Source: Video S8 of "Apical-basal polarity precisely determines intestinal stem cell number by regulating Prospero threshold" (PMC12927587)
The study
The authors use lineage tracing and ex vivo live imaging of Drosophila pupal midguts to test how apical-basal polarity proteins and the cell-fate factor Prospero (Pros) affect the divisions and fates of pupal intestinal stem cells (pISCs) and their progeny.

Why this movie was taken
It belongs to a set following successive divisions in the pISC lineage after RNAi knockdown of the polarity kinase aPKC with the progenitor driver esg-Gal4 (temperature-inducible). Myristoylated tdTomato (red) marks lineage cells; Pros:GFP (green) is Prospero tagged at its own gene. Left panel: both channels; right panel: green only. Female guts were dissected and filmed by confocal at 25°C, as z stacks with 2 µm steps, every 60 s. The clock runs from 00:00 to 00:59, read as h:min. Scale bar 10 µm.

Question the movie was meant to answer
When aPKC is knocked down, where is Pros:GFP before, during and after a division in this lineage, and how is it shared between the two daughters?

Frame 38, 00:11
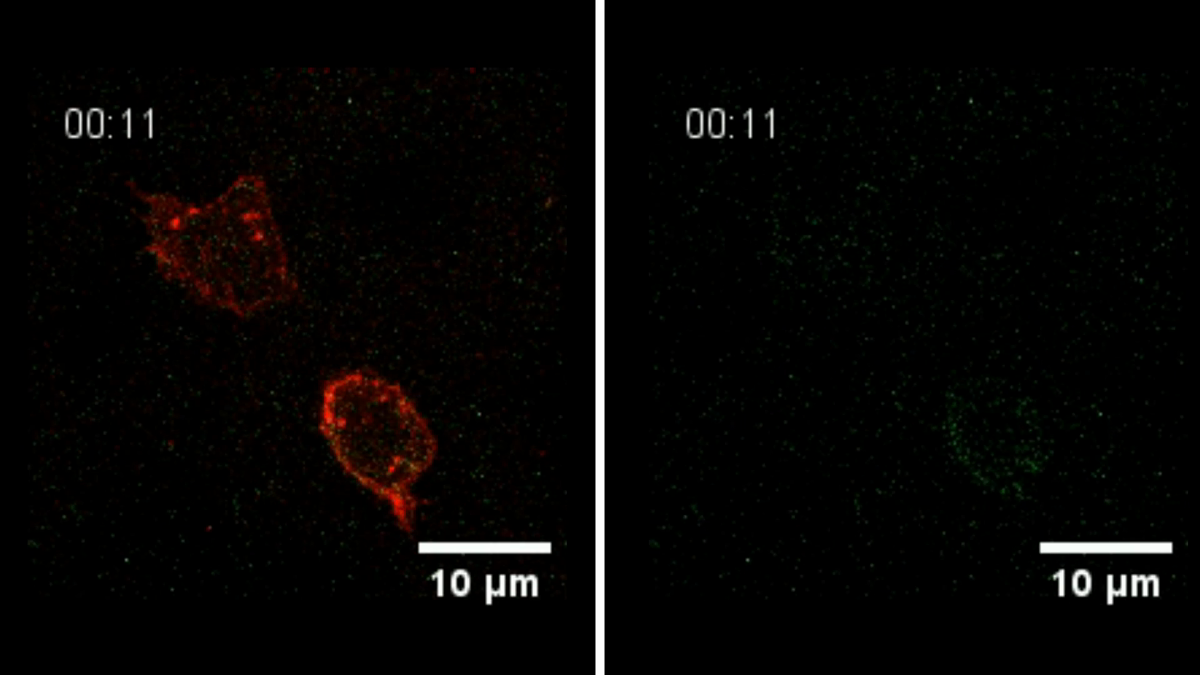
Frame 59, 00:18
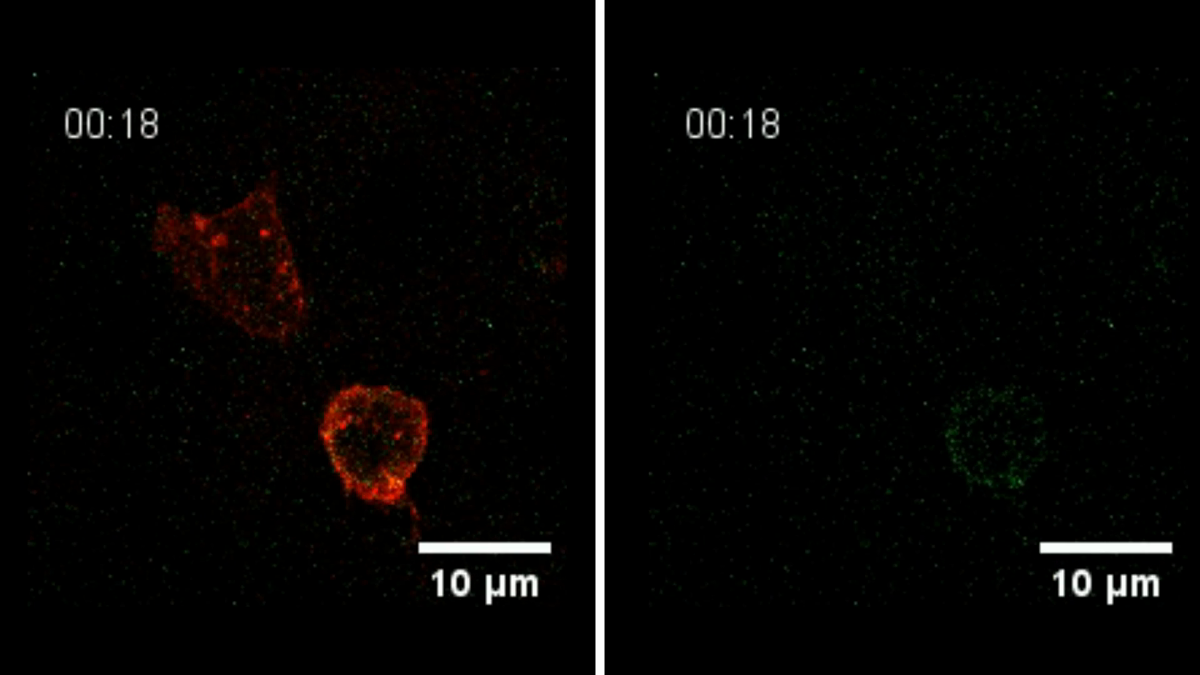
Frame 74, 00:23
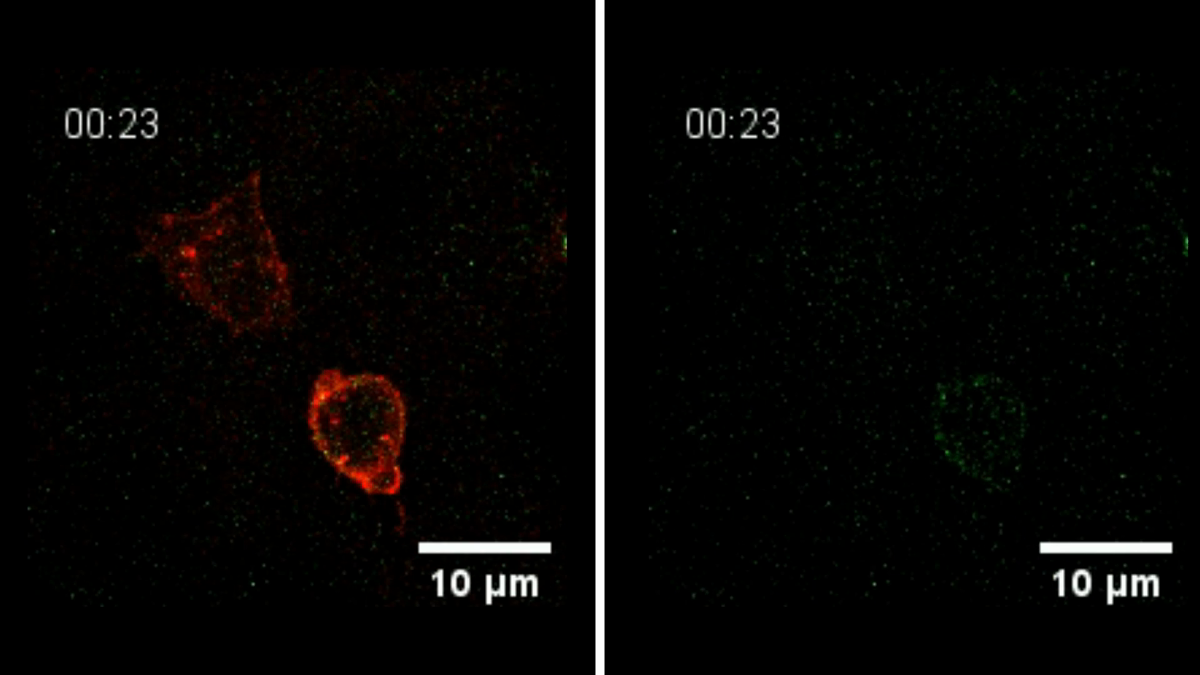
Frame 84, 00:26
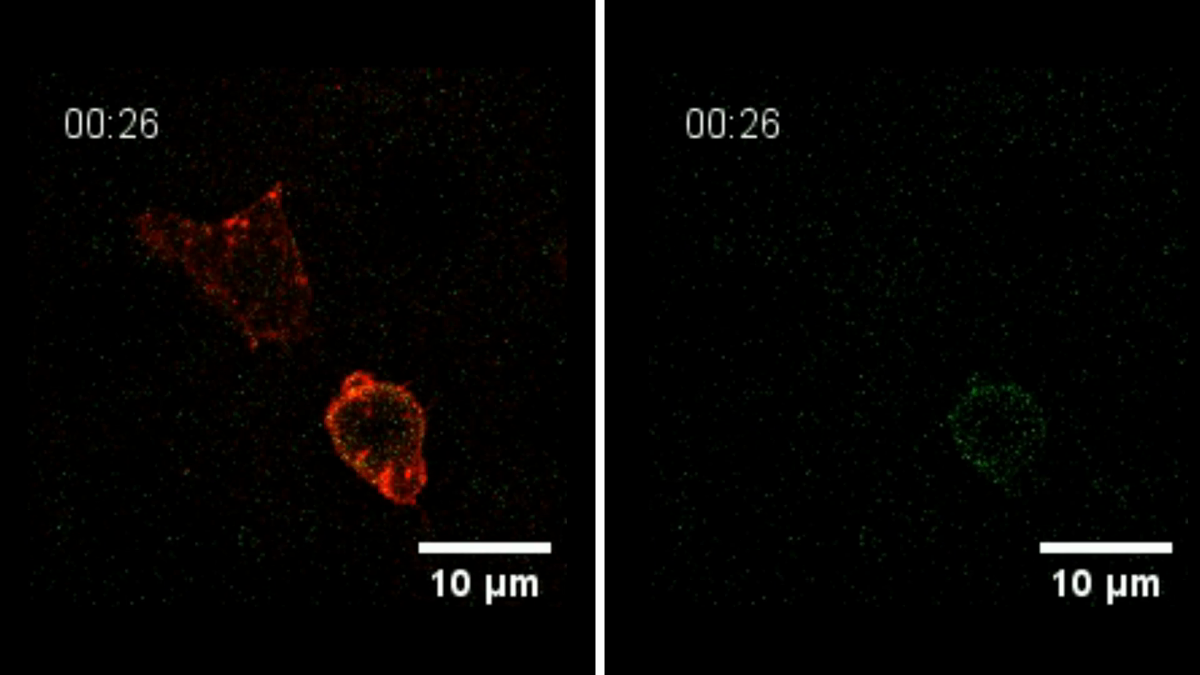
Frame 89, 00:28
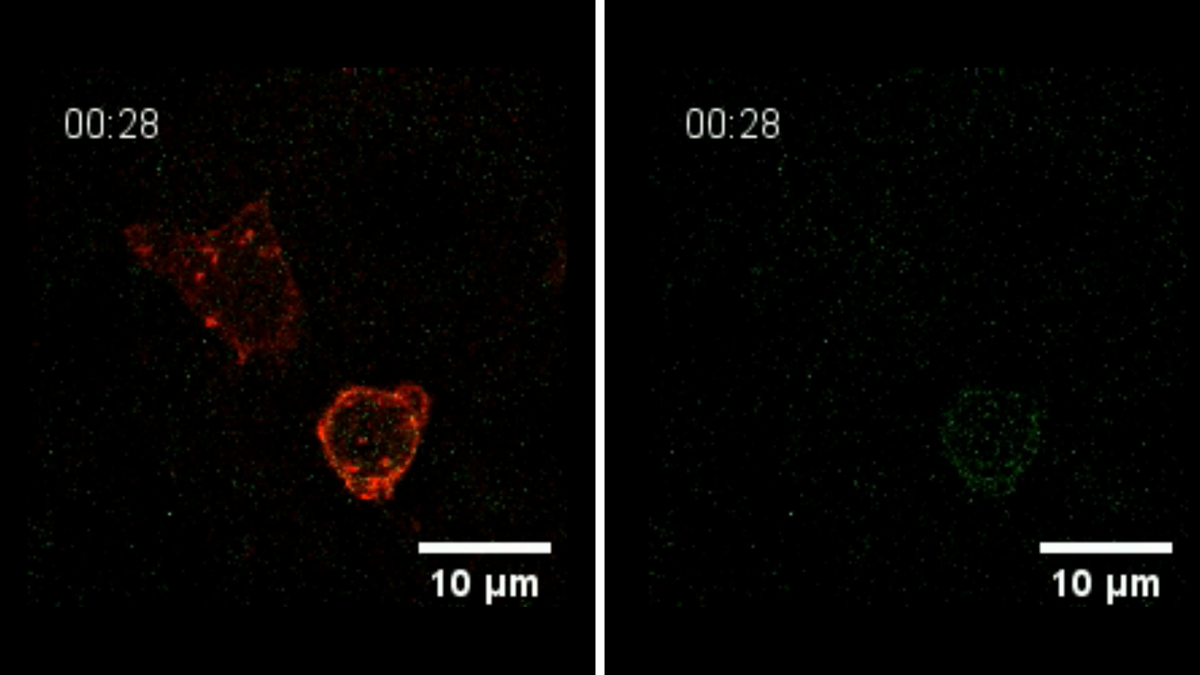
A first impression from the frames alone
Pros leaves the nucleus and forms a cortical ring for about half an hour without settling into a crescent. The frames show the Pros:GFP patch dispersing by 00:10, a ring by 00:11, and no lasting crescent until 00:40, although the later division axis lies largely in the imaging plane. Established work shows that loss of aPKC leaves the adaptor Miranda all around the neuroblast cortex. Inference: the knockdown removes apical exclusion of Pros but leaves cortical tethering intact, so the two steps separate. The signal is weak and no matched control is in this movie. A normal symmetric division, or a spindle that turned into the plane late, remains possible.

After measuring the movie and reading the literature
Fate factor rings whole cell without aPKC
In a fly gut stem-like cell from an animal depleted of the polarity kinase aPKC, the fate protein Prospero leaves the nucleus and lines the whole cell edge for about half an hour with only a slight bias, never forming a strong crescent before division; the authors already report this for the same movie.

What cannot be tested comes first. Miranda, aPKC level, spindle and other z planes are absent from this movie, so the cause is inferred for this cell.

Gut stem cells normally sort the fate factor Prospero (Pros) to one daughter by tying it to the cortex through Miranda and excluding it apically through aPKC. The first reader proposed that aPKC knockdown breaks exclusion but not tethering.

The observation holds in the one dividing cell. Pros:GFP is nuclear, then lines the edge from 00:11 to 00:40, with rim 4-7 times core, falling to 2 before elongation. It is not bleed-through: bright red blebs have almost no green. Rim polarity is 0.08-0.20, against 0.50 for the crescent in the unmanipulated cell of Video S1. But it is not perfectly even: 3 of 4 windows exceed a noise limit of 0.08-0.09, and one leans along the later division axis. The claim is therefore "no strong crescent", not "uniform".

Of five other movies, only S7, the other aPKC-knockdown stem-type cell, repeats the ring, making 2 of 2. It too keeps a weak bias in all four windows. S1 starts even and then polarises, so persistence, not the ring, marks the knockdown; only one control was compared. The aPKC-knockdown EMC (S9) lacks a ring by eye. With miranda knocked down, the rim is weak (1.2-1.6), yet one such cell (S5) is more asymmetric (0.24-0.31) than ours, which speaks against a clean tethering story from movies alone. Control spindles usually stand at about 83 degrees to the basal surface (Fig. S1J), so a hidden crescent along z keeps about 10%.

What supports the mechanism is the paper's fixed tissue: Mira with Pros around the cortex in knockdown pISCs and ISC-like cells (n=30, 12), with Baz still apical. The paper also reports this very cell. Fig. S5K is this movie, with the ring as an inset at 30 min, described as ubiquitous on the membrane. In neuroblasts, cortical Miranda in mitosis after aPKC loss or inhibition was already known.

Daughter shares after division are too noisy to judge. The late rise in interior signal rests on one weak cell and partly follows tdTomato, so neither is claimed.

Verdict: a real observation, a likely but locally untested mechanism, and already in the source. What remains is a small correction: "evenly distributed" hides a weak residual bias of unknown cause.

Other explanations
1) Crescent hidden by z plane or view, or late spindle turning: about 10%. The source shows control asymmetric spindles at about 83 degrees to the basal surface (Fig. S1J), so a crescent could lie along z. Against: these daughters separate largely in plane; S7 and fixed cells agree. Untestable without the stack. 2) Normal symmetric EMC-type division: about 4%. The authors label the cell ISC-like (Fig. S5K); the single aPKC-RNAi EMC (S9) has no ring by eye, though its masks are poor. 3) Bleed-through from tdTomato: under 1%; bright red blebs have almost no green. 4) A normal early-mitosis ring that simply persists because mitosis is slow ex vivo: about 2%. S1 also starts even (0.09-0.11) and then polarises, so a ring alone is not diagnostic; only 1 control was compared. Incomplete knockdown is compatible with the main reading.

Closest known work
Nearest: PMC12927587 (source, text passages and figures opened): same movie, observation and explanation. PMC5783611 (Hannaford 2018, passages opened): in aPKC-RNAi neuroblasts Miranda stays cortical in mitosis (100%, n=5), and interphase cortical Pros needs Miranda; differs in tissue and in showing Miranda rather than live Pros. PMC6361133 (passages opened): inhibiting aPKC before nuclear envelope breakdown gives uniform cortical Miranda in mitosis; neuroblasts. PMC10701448 (passages opened): wild-type crescent protocol only. Left as new: only numbers for duration and residual bias, no new biology.

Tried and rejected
A check was spoiled by a background that included the scale bar and by small masks; a check stopped after the main movie; a check replaces both. S9 masks are poor (bright neighbour) and S1 windows after frame 42 shrink, so neither is used for polarity. The S1 arm of a check and the S7 arm of a check crashed; S7 was redone in a check. My earlier draft said only two movies were unopened (it is three), called the daughters equal from nuclear peaks of 75 and 71, and stated blebs were weak in green before measuring it; the first two are corrected and the third is now measured. The earlier claim that the bias mostly lies off the division axis is narrowed: one window lies along it. Late interior rise not claimed.

